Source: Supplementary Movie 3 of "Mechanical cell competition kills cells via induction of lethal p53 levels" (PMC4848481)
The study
The authors use MDCK (dog kidney epithelial) cells carrying a tetracycline-inducible shRNA against the polarity gene scribble (scribKD cells). They study how these cells behave alone and next to wild-type cells, and how they respond to crowding.

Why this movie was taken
To follow these cells at high plating density with no wild-type cells present. Cells were seeded on round adhesive patterns, 800 µm in diameter, surrounded by a cell-repellent surface. Left: scribKD -TET (no tetracycline, scribble not silenced, control). Right: scribKD +TET (scribble silenced; the methods give 72 h tetracycline before plating). White is nuclear GFP, so only nuclei are labelled. Live imaging in this study used a 10x air objective. The printed clock runs from 00:00 to 39:48, read as hours:minutes, which over 200 frames means about 12 min per frame. No scale bar; the pattern diameter gives the scale.

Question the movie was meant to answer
How do the number, density and arrangement of nuclei on the pattern change over time in each of the two cultures?

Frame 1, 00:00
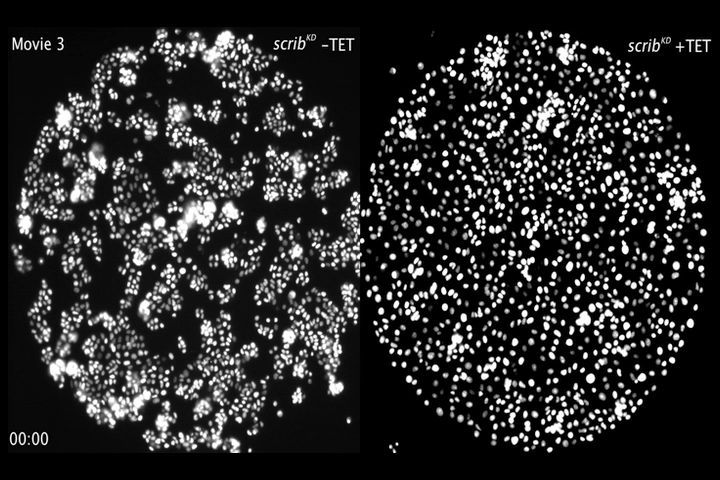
MDCK cells are kidney epithelial cells that bind their neighbours through E-cadherin and normally form a polarised single-layered sheet. Scribble helps to set up that polarity at the lateral membrane. Here each sheet is confined: cells can spread and divide on the adhesive disc but cannot migrate off it, so proliferation has to raise density until division slows or cells are lost. In crowded wild-type epithelia, extrusion and death are known to offset division. The experiment asks whether cells lacking scribble tolerate the same crowding when no wild-type neighbours are present to compete with them.

The two cultures start in different states. Control cells have gathered into cohesive islands of small, tightly packed nuclei, with gaps between them that are probably uncovered substrate. Blurred, very bright clumps suggest cells piled above the focal plane and not yet incorporated into the layer. Scribble-silenced cells already occupy nearly the whole disc, their nuclei larger, more separated and more evenly spread, with only a few clusters. This fits flatter, more spread cells with less compact cell-cell packing, though seeding differences could contribute. The control is therefore locally denser but less complete, and each culture's change should be judged against its own start.

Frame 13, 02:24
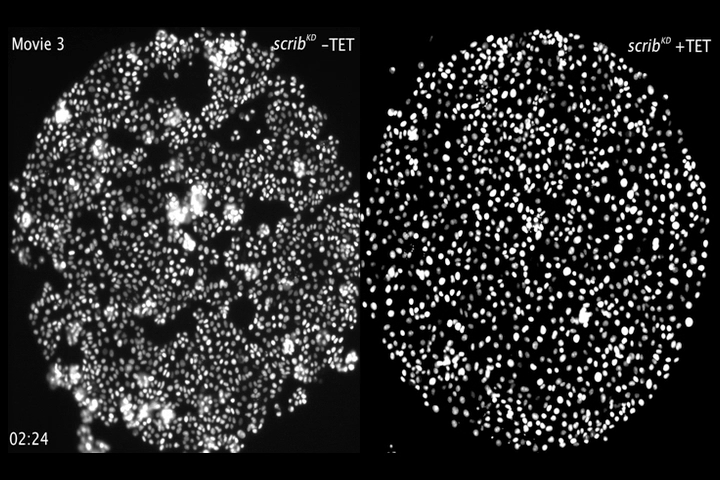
The control cells are spreading out of their islands and joining into a nearly continuous sheet. Neighbouring islands widen, meet and merge, so most channels between them have closed by 02:24 and only scattered, often smooth-edged gaps remain. This is too fast to be mainly division, since MDCK cells typically take most of a day to cycle. More likely, cells at island margins crawl onto free substrate with lamellipodia, pulling followers through their junctions, and new E-cadherin contacts seal the fronts where they meet. Several bright piles shrink or flatten as more separate nuclei appear around them, so stacked cells are probably entering the layer; any rise in countable nuclei partly reflects this. A few large piles persist.

Scribble-silenced cells, with little free space left, mainly even out: their clusters loosen and nuclei space more uniformly, with no obvious change in number. They remain sparser than controls, a difference in starting density that matters for comparing crowding later.

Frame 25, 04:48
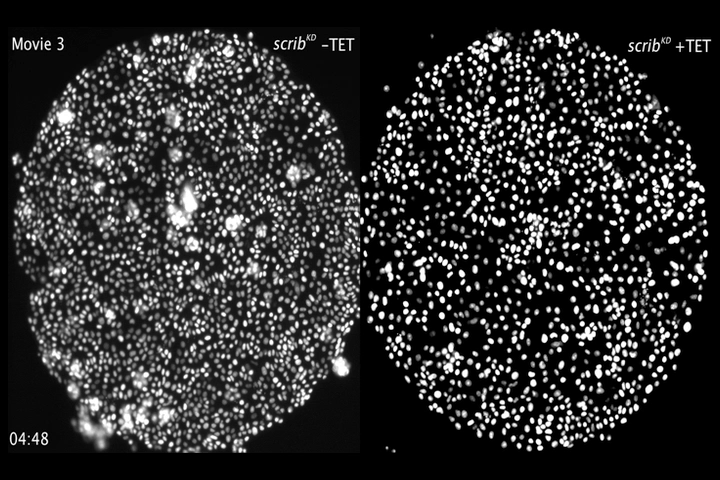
The control cells have completed their sheet. Small gaps close first and the largest, near the upper rim, seals by about 04:24. The sheet also fills most notches along its edge and now follows the disc boundary. Cells bordering gaps probably crawl inward; in other epithelia, contractile actomyosin cables can help close such holes, but nuclear GFP cannot distinguish the two. Nuclei become more evenly spaced as the tissue draws on its crowded regions to cover free substrate, and several piles shrink. With little space left to spread into, further increases in cell number, or entry of cells from the remaining piles, must now raise density.

Scribble-silenced cells stay sparser but keep rearranging. One compact clump loosens, while nuclei gather around the centre and in the lower right, leaving thinner areas between. This revises my earlier reading of steady evening-out: cells are still motile enough to redistribute, and local crowding need not mean more cells. Overall number shows no clear change.

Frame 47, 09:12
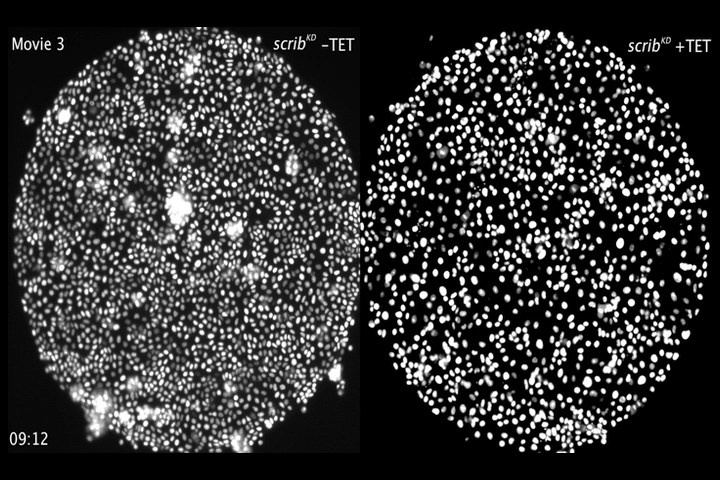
The control tissue is now a closed monolayer that has begun to crowd. With the disc covered, nuclei space out more evenly, the last notch in the left margin fills, and many smaller piles fade or shrink. Countable nuclei rise by roughly a tenth over these 4.4 h, including in flat regions away from the largest piles, so division, helped by cells entering from piles, is now packing the layer. The two neighbouring central piles instead draw together into one rounded mass by about 07:48. This suggests cohesive cells, or trapped dead ones, remaining on top rather than entering the layer.

Scribble-silenced cells keep exchanging positions, and the compact central group gradually disperses while other local clusters form and dissolve. Tiny clustered specks among intact nuclei, already present at 04:48, recur at new sites through 09:12. They look like fragmented nuclei, so some cells are probably dying by apoptosis, which my earlier notes missed. Other cells are dividing: near the centre one nucleus releases its GFP through the whole cell at 09:00 and its chromosomes line up in a bright plate by 09:12. Total number shows no clear change, so losses are few or roughly balanced by such divisions.

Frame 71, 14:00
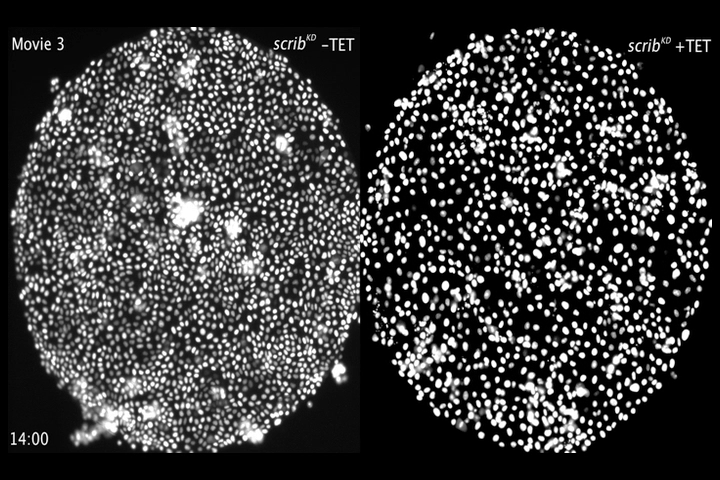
The control sheet crowds only slightly, with little rearrangement: its nuclei stay small and evenly packed, no region thins, and countable nuclei rise by only about 4%. Division therefore either slows or is nearly matched by losses, though the counts alone cannot say which. The rounded central pile loosens from about 12:24 into an irregular cluster with separate nuclei at its edge. Some of its cells are therefore probably still alive and able to leave, which weakens my earlier suggestion that they simply stay on top.

Scribble-silenced cells remain sparser overall but become locally crowded. Groups near the lower-left and lower margins persist for hours, and by 14:00 more clusters contain overlapping, blurred nuclei. Cells there are probably being squeezed upward or stacked, as might happen if weaker polarity disturbs a single-layered arrangement; focus cannot separate this from extrusion. The cell that had lined up its chromosomes at 09:12 separates into two daughters by 09:36, so division continues. Yet fragment-like specks keep appearing at new sites, including the left margin, and between the clusters the nuclei stand further apart. Countable number starts to edge down, by a few percent, so deaths or extrusions now probably outpace division slightly; stacking also hides some nuclei.

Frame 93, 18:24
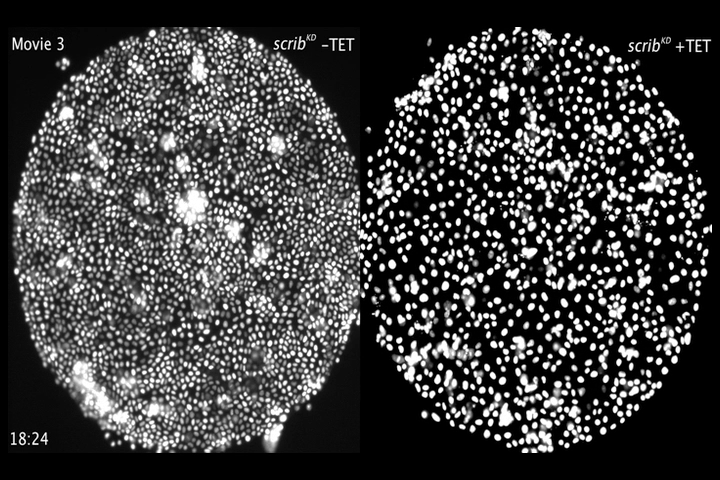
The control sheet crowds faster: countable nuclei rise by about 12% since 14:00, in flat regions as well as overall, so its cells are still dividing despite the high density. Surplus cells are also reorganising. The multicellular mass overhanging the lower-left edge draws back by about 16:12 and then spreads along the margin. A small mass beyond the lower-right edge slides up along the margin and flattens against it around 17:00, whereas a separate group at the lower margin is drawn out into an overhanging tag. Several diffuse interior piles tighten into distinct mounds, so crowded cells can still be retained on top. Near the lower right, two small patches of nuclei blur and dim between 17:48 and 18:24, ringed by sharp ones. The layer has probably lifted there, either buckled by crowding or raised by fluid beneath it.

Scribble-silenced cells remain sparser and mobile: the lower-left group stretches into an inward band, the lower-margin crowd loosens, and nuclei line up densely at the upper-left edge. One group near the middle blurs around 16:12–17:00, then returns to a sharp clump, so blurring need not mean permanent extrusion. Fragment-like specks appear at further sites, consistent with continuing apoptosis, and the culture thins modestly, with about 5–8% fewer countable nuclei.

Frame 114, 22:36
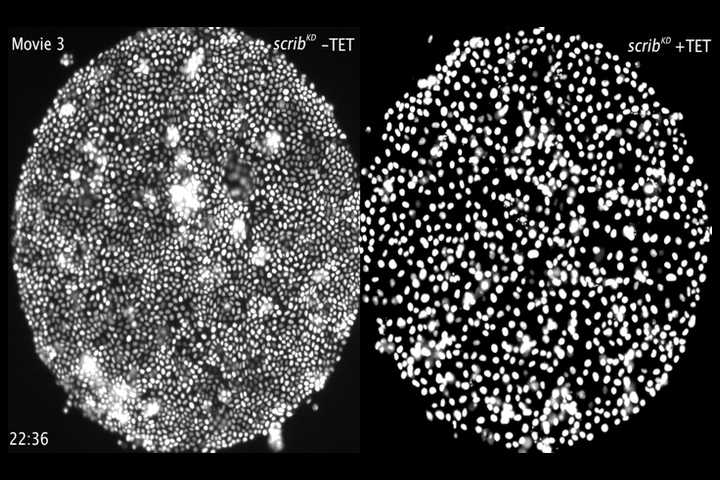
Part of the control sheet probably lifts off the substrate. Just right of the central pile, in-focus nuclei give way to a patch of dim, enlarged, blurred ones, faint by about 20:24 and distinct by 21:36. Nuclei remain inside it, so this is unlikely to be a simple hole. MDCK sheets are known to form domes when polarised cells pump fluid in the apical-to-basal direction beneath them (PMC10690596); such a dome would indicate functional polarity. Buckling under crowding could also contribute, and nuclear GFP cannot separate the two. The two small patches near the lower right settle by about 19:00, so the first lifts were reversible. Elsewhere the layer packs more tightly, with countable nuclei up by a further 13–15%. The lower-left mass spreads inward as separate clumps, and the tag at the lower margin still overhangs.

Scribble-silenced cells show no comparable lifted patch. They keep redistributing: the upper-left crowd disperses, the lower-left band contracts into a blurred cluster, and stacking grows near the lower margin. New nuclear fragments near the centre suggest continuing apoptosis. Countable nuclei fall by about another 6%, so the culture keeps thinning slowly, although stacking may hide a few.

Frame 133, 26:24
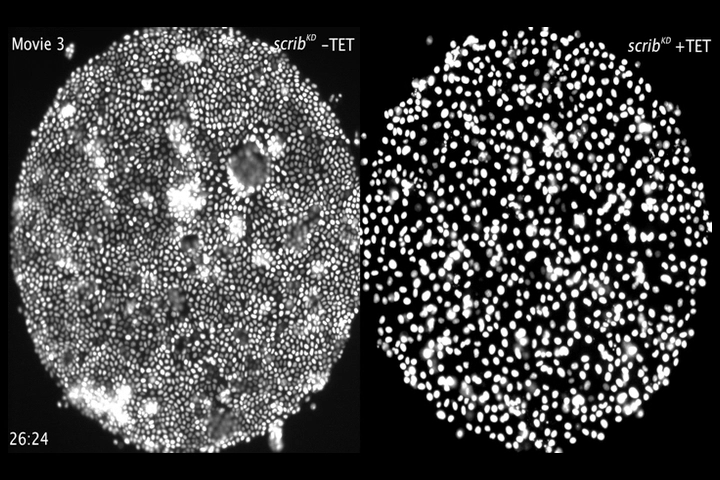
The control sheet is probably doming. The blurred patch beside the central pile expands and rounds up by 24:24, goes slack within one frame at 24:36, then refills and is fullest at about 26:00 before shrinking slightly by 26:24. Its rim of bright nuclei is as expected if steep walls stack nuclei along the line of sight. Slow filling and sudden loss of volume fit fluid pumped beneath a sealed, polarised epithelium that leaks and reseals, better than crowding-driven buckling alone. Similar smaller patches appear near the lower margin by 24:24, then right of centre and below the central pile. Around them the layer packs slightly tighter, and the lower-left cells draw back into a compact marginal mass.

Scribble-silenced cells still form no comparable domes, but their lower density could explain this as well as impaired polarity. The lower-margin crowd partly disperses while cells gather again at the upper-left edge. Nuclear fragments persist near the centre and accumulate towards the lower right from about 24:24, supporting continued apoptosis. Cells also divide: at 23:48 two spindle-shaped cells fill with dim GFP around a bright chromosome mass, and by 24:24 the lower one has separated into two bodies. A third divides nearby by 24:36. Overall number shows no clear change.

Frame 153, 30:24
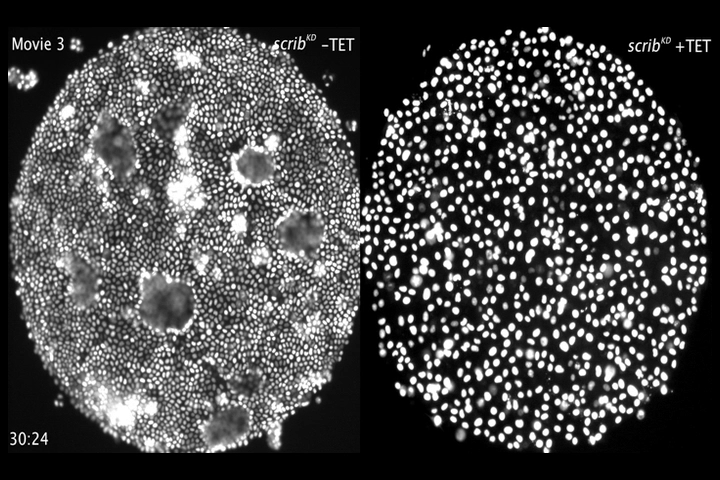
The control sheet is now doming widely, and its domes both fill and empty. The lower central dome grows from a faint patch into the largest, with a sharp rim of stacked nuclei by 30:24; domes to the right and at the lower margin also enlarge, and new ones rise along the upper left, left flank and above the central pile. The first dome instead peaks at 28:12, loses much of its area in a single frame by 28:24, and stays smaller, while the small patch below the central pile disappears. This abrupt, partial emptying fits fluid pumped beneath a sealed epithelium and sometimes leaking out, perhaps through a transient break. The flat areas pack still more tightly, with local density up by about a tenth, so the sheet is probably still gaining cells.

Scribble-silenced cells become more evenly spaced: the upper-left edge crowd and many overlapping clusters break up, leaving fewer stacked nuclei. Stacked cells probably re-enter the layer or are shed, and shedding must contribute, because countable nuclei fall by about 6–10% even as clusters that could hide them disperse. Fresh nuclear fragments near the lower margin around 27:48–29:00 support continued apoptosis. No comparable domes form.

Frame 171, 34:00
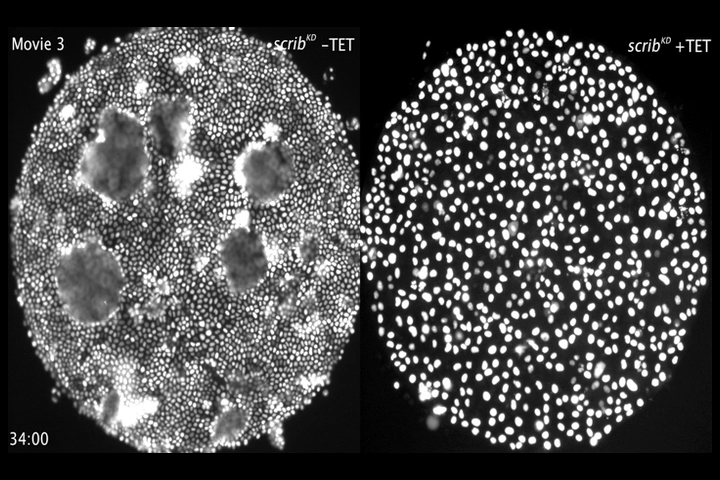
The control sheet keeps inflating domes slowly and losing them abruptly. The lower central dome, the largest at 30:24, shrinks suddenly by 30:48, partly refills, and by 31:36 has fallen to a knot of crowded nuclei. The far-right dome is sharply rimmed at 31:36, mottled at 31:48 and gone by 32:12. By contrast, the left-flank and upper-left domes enlarge over hours, the first dome beside the central pile refills after its earlier loss, and a new dome right of centre appears around 32:48 and widens to 34:00. Slow filling with sudden emptying fits steady ion and water transport beneath a sealed epithelium until a junction or the rim probably gives way. Nuclei settle back where domes collapse, leaving no lasting hole, so the cells largely stay joined. Flat regions remain densely packed.

Scribble-silenced cells still form no domes. Their nuclei stay evenly spaced and far sparser, with further overlapping clusters dispersing. Fresh fragments near the top and right margin by 34:00 point to continued apoptosis, and a blurred clump at the lower-left edge may be cells being shed. The culture thins a little further, by about 5–7%.

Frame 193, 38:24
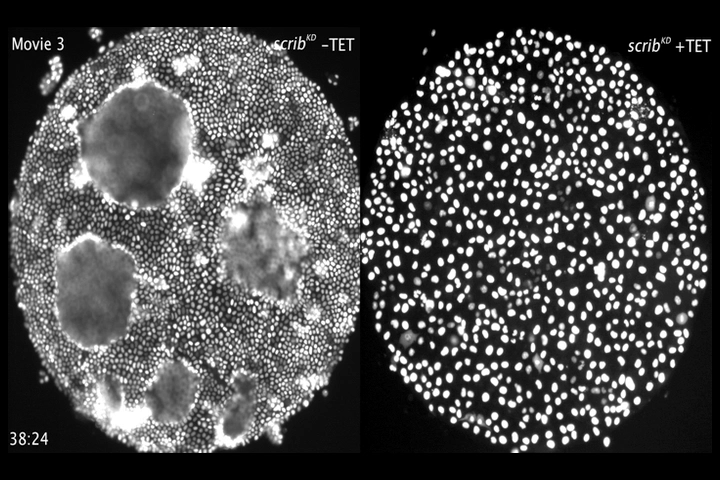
The control sheet's domes now merge as well as fill and empty. The two upper-left domes are separate at 34:12 and joined at 34:24, so the strip of attached cells between them probably peels off within minutes under fluid pressure. The combined dome then loses its notches and becomes nearly round, about 240 µm across, by 38:24, as expected when pressure and epithelial tension even out along one rim. The right-of-centre dome widens until 37:36, carrying a neighbouring cell pile out of focus as it lifts, then loses its sharp rim by 38:24 while patchy nuclei reappear, so it is probably deflating into a slack, folded sheet. The dome above it collapses by 35:24, partly refills by 36:12 and sinks again by 37:00, suggesting a leak that briefly reseals. A new dome grows near the lower margin. Flat regions stay densely packed.

Scribble-silenced cells remain sparse, evenly spread and dome-free. Their number has levelled off. Fresh fragments suggest continuing apoptosis, so any losses are now roughly balanced by division; the blurred cells near the lower-left edge could be either dividing or being shed.

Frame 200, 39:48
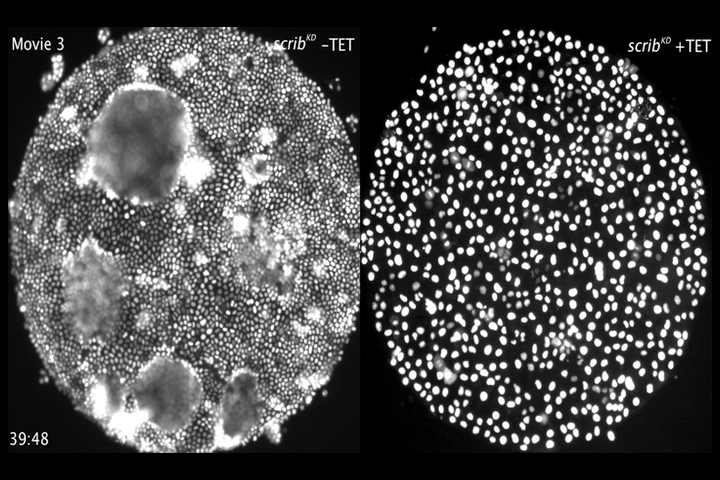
The control sheet is still pumping up some domes while others vent. The left-flank dome, tautly rimmed until 39:00, goes slack at 39:12, and its nuclei come back mottled and then shrink inward by 39:48. A leak probably released its fluid, leaving surplus epithelium to fold before it settles. The right-of-centre dome keeps sinking and sharp nuclei return across much of it, confirming that it was deflating. The large upper-left dome draws in along its left side but stays inflated, perhaps after a partial leak. The two lower domes become fuller and smoother, so each dome seems to leak independently. Flat regions stay tightly packed.

Scribble-silenced cells end sparse and dome-free but are still dividing. In the upper right, several nuclei spread their GFP through the cell around a bright chromosome mass at 38:48–39:12, and paired daughters follow by 39:12–39:48. Fragmented nuclei persist nearby, so cells are also dying. With number now level, but about a quarter below its 04:48 value, division is being offset by death or shedding, consistent with poor tolerance of crowding. Their sparser start prevents attributing the whole difference to scribble loss.

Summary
MDCK cells adhere into a sheet that cannot leave its disc, so division raises density unless death or shedding offsets it. Control cells began as compact islands (00:00), spread and merged, and sealed the sheet by about 04:48. Surplus cells remained in piles, some loosening and others tightening. The sheet then kept gaining cells, slowly at 09:12–14:00 and faster to 22:36, so nuclei became smaller and closer together. Small patches lifted briefly near 18:12; from about 20:24 the sheet rose into domes that filled over hours, merged (34:24) and often lost fluid within one or two frames (24:36, 28:24, 31:36, 39:12), sometimes refilling, as expected of fluid pumped beneath a sealed, polarised epithelium.

Scribble-silenced cells covered their disc from the start. They clustered and stacked locally, most visibly at 14:00–22:36. They divided (09:00–09:36, 23:48–24:36, 38:48–39:48) and also left nuclear fragments from at least 04:48. Their number fell slowly from about 09:12 to 34:00, then levelled off as an evenly spaced, sparse layer without domes.

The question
Control nuclei go from patchy islands to a complete layer that becomes steadily denser: about 2,150 detectable nuclei at 04:48, 2,350 at 09:12, 2,750 at 18:24, 3,150 at 22:36 and 3,400 at 30:24, with flat regions reaching about 7,000–8,600 per mm² by 39:48. Later totals are unreliable because domes hide nuclei. Silenced nuclei do the opposite: about 1,150–1,200 at 04:48 become about 800–880 by 34:00–39:48, a loss of roughly a quarter to a third, leaving about 1,600–1,750 per mm². Typical distance to the nearest nucleus grows from about 14 to 18 µm. Because divisions are visible, this loss means death or shedding outpaced division and then matched it. In other work, scribble-depleted MDCK cells alone held a fairly constant count, and depleted cells competing with wild type died when crowded (PMC8137148). Here high plating density probably started the silenced cells above the density they can sustain. Counts are approximate: piles, clusters and saturation merge nuclei, division and death were not scored, and the cultures started with different arrangements and densities.

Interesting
First, only control cells form domes. Scribble-silenced cells may lack sealed junctions or directed ion transport, or may simply be too sparse: they end nearly five times sparser than flat control regions, and MDCK domes are reported in highly confluent layers (PMC10690596). I am fairly confident that the blisters are domes, but unsure why they are absent from silenced cells. Density-matched cultures, ouabain, ZO-1 staining and transepithelial resistance would test this.

Second, silenced cells fragment without wild-type neighbours, so their own crowding may be enough to kill them. Losses occur while the culture is densest and number levels off once it thins, which fits density-dependent death. Apoptosis is likely; crowding as its cause is uncertain, because silencing alone could be toxic. Cleaved-caspase-3 imaging across seeding densities, with a caspase inhibitor and scribble rescue, would separate these.

Third, late control nuclei are unevenly packed. Between the upper-left and left-flank domes density rises only from about 6,200 to 7,200 per mm² between 22:36 and 39:48, whereas near the upper-right edge it rises from about 6,100 to 8,600. Domes may draw in or stretch adjacent epithelium, or growth may differ by position. Nuclear tracking, confocal height maps and membrane labelling during inflation and collapse would test this.

